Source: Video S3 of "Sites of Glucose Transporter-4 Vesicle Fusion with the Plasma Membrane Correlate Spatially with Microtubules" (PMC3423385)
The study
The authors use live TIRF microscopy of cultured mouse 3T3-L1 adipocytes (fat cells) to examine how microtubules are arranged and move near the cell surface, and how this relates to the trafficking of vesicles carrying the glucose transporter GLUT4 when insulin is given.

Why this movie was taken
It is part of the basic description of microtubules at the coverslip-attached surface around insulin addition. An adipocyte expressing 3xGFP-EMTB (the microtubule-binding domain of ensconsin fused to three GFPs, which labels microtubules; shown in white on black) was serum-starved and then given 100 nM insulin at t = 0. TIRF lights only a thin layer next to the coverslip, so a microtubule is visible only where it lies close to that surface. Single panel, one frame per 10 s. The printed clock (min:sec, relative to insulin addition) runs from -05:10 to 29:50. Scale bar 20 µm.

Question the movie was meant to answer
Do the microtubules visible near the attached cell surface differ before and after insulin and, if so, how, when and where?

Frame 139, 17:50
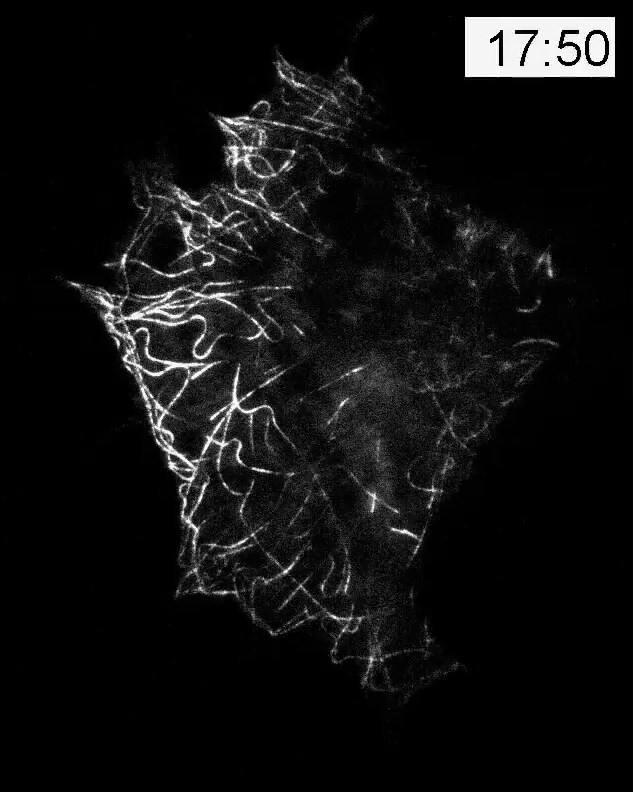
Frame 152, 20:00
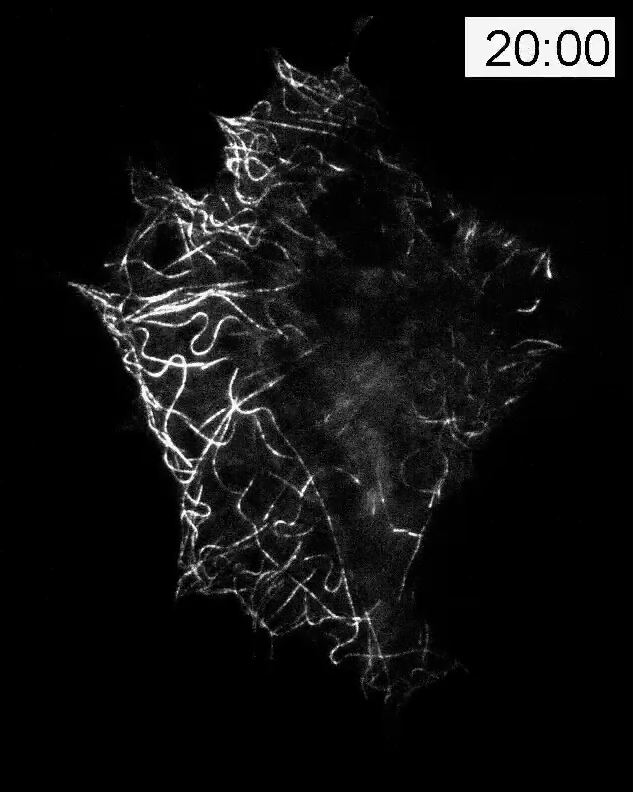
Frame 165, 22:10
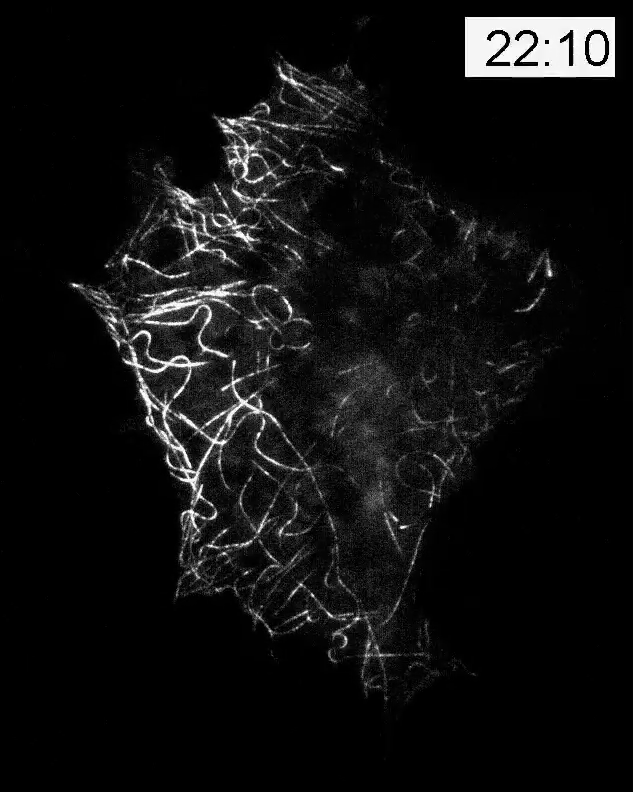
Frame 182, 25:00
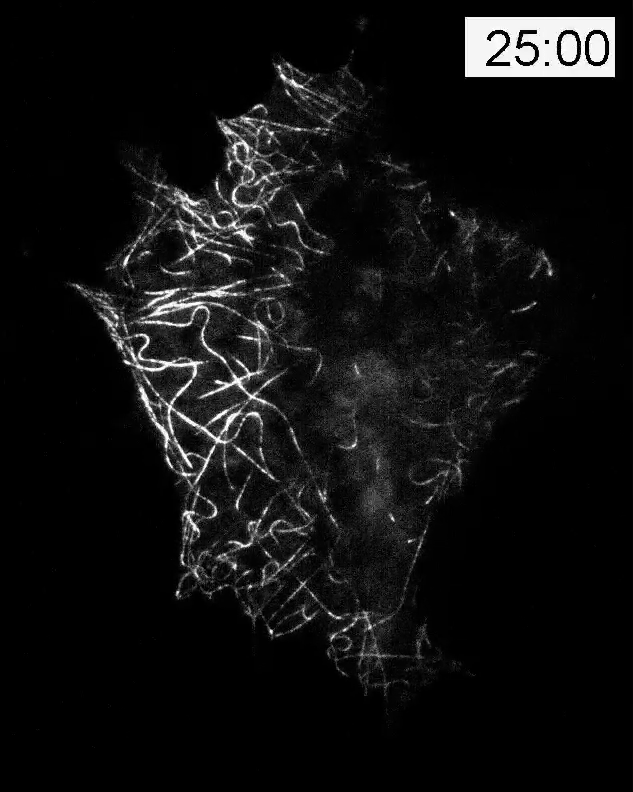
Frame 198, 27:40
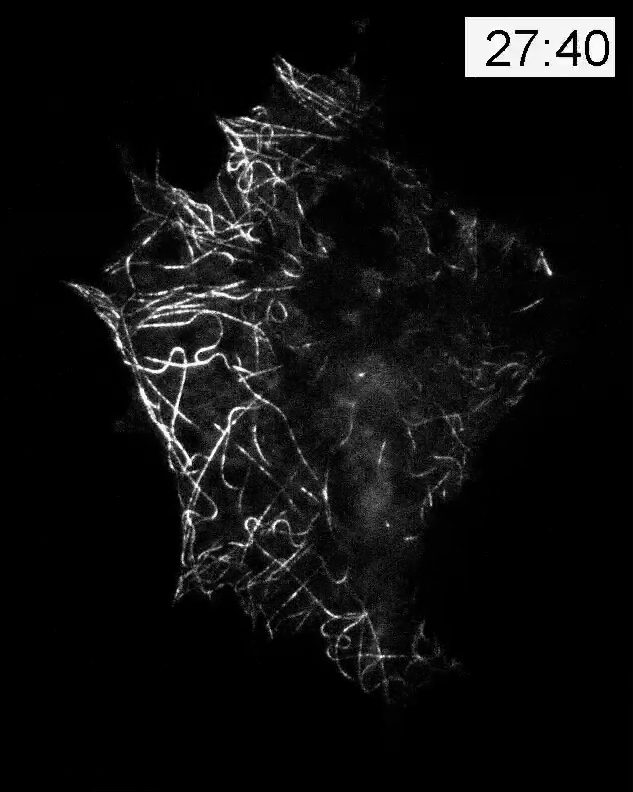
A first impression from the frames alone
One marginal microtubule grows unusually slowly and for long, then is lost rapidly. Seen: the tip follows the concave margin at about 1.5 to 2 µm per minute for more than five minutes, passes the tapered end by 22:50, stays long until 26:30, then loses about 6 µm in 20 s. Established: plus ends in cultured mammalian cells commonly grow several times faster and often pause or shrink. Minus ends can also grow slowly when decorated by CAMSAP proteins. Inference: this may be a restrained plus end, a plus end slowed by the reporter, or a growing minus end. Margin guidance without catastrophe would also be notable.

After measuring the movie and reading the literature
A fat-cell microtubule that lengthens very slowly
In one fat cell, one microtubule end crept along the cell edge at about 1.5 to 1.8 µm per minute for roughly eight minutes and was then lost in two fast steps; which end it was, and why it was slow, were not tested.

A microtubule grows by adding subunits at its ends and loses them suddenly. The first reader picked out one filament on the concave margin of this fat cell whose tip crept instead of racing.

What was not tested comes first. No end marker was imaged, no tip speed could be measured in a tubulin-only cell (0 of 8 lines in S2), and depth was not measured. Polarity and cause therefore stay open.

The filament itself is clear: 1 filament in 1 cell. Its tip appears at frame 122, pauses at 129-134, then advances at about 1.7 µm/min until it meets a crossing bundle near frame 166; the average from 123 to 168 is 1.5 µm/min, and threshold hardly matters. It bends with the margin. The reported rate is right and the duration an underestimate. The ending differs: about 4 µm is lost at frames 182-184, the end holds for about a minute, and then 4.8 µm goes in 20 s at 191-193. The stop looks like a rescue; whether the end grew again is unclear, because eye and fixed path disagree.

Is it assembly? Speckles on the shaft stay within 0.2 µm over frames 160-182, which argues against sliding then; a test from frame 150 was inconsistent. Cytoplasm beside the path was lit before the tip arrived and steady in 2 of 4 stretches; in the other 2 it rose, mostly once the tip was there. Settling in depth is therefore less likely, not excluded, since the paper shows z movement.

Is it unusual? Against published rates, yes: about 20 µm/min in 3T3 fibroblasts and about 10 in myoblasts, while this chamber was at 37 °C. Within the cell, 3 of 8 other lines gave fronts, fitted at 2.1-2.4 µm/min, and 2 of the 3 were lost quickly. But these fits are ragged, parts run at about 4 µm/min, and they did not get the sliding and depth tests. All 3 are faster than the marginal tip. They do not establish a general slow class.

The most economical reading, about 60%, is an ordinary dynamic end, probably plus, growing slowly, perhaps held back by the EMTB label. A minus end is the main rival.

I found no tip growth rates in the source text read or in Figs 2, 3 and 4; several supplementary figures were unavailable. The deciding experiment is EB3 with tubulin alone, before and after insulin, and at low and high EMTB.

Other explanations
1. Growing minus end: about 18%. For: slow, steady advance, the slowest of 4 fronts measured. Against: two fast losses from the same end are less expected of a CAMSAP-protected end (established knowledge). Not tested.
2. Existing filament gradually entering the TIRF layer: about 12%. For: TIRF hides depth, the paper shows movement in z, and the cytoplasm signal rose in 2 of the 4 stretches. Against: sharp tip moving one way over about 13 µm; the other 2 stretches flat; loss from the same end.
3. Sliding: about 5%. Against: stationary speckles, frames 160-182. Open before frame 160, and if the stripes reflect fixed heights above the glass.
4. Two filaments joined by eye: about 5%. A faint neighbour lies near the margin, but the main line is continuous.
A cause inside the best explanation, not a separate rival: slowing by 3xGFP-EMTB. Possible, untested; S2 could not decide (0 of 8 lines).

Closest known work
PMC6698575 (opened, passages), the nearest: 3T3 fibroblasts, EB3 growth 21.5 ± 19.4 µm/min, GFP-tubulin about 20.7, growth at the margin lasting about 14 s. Same: mouse 3T3-family cells, growth near the margin. Differs: more than ten times faster, runs of seconds; not adipocytes, no EMTB; its slowest tracks are 3.3 µm/min, so it would not report this tip.
PMC1971230 (opened, passages): C2C12 myoblasts, growth 0.165 µm/s, shrinkage from the cortex 0.562 µm/s, dwell at the cortex 320 s. Same: long-lived ends at the cortex, then fast loss. Differs: ends dwell; no minutes-long creep.
PMC3423385 (source, opened): same movie, no growth rates found.
PMC10908866 (abstract only): MAP7 microtubule-binding domain reported to stabilize microtubules. PMC10940162 (abstract only): CAMSAPs on growing minus ends.
Left as new: one filament that creeps for minutes in one EMTB-expressing, insulin-treated adipocyte. Growth, rescue and fast loss are known.

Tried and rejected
Step-fit tip tracking failed, replaced by threshold tracking. The automatic detector of new segments excludes anything below about 2.7 µm/min and is contaminated by lateral movement; its median of 3.8 µm/min (347 segments) is not used, but it gives no support for slow ends being common. 5 of 8 other lines in S3 (D, H, E, V, L) were unusable, so the one pre-insulin line (H) gave no comparison. 0 of 8 lines in S2 usable. My first draft said the 3 other fronts show that slow ends are not unique; rereading a check weakens that, and it is withdrawn as a firm claim.

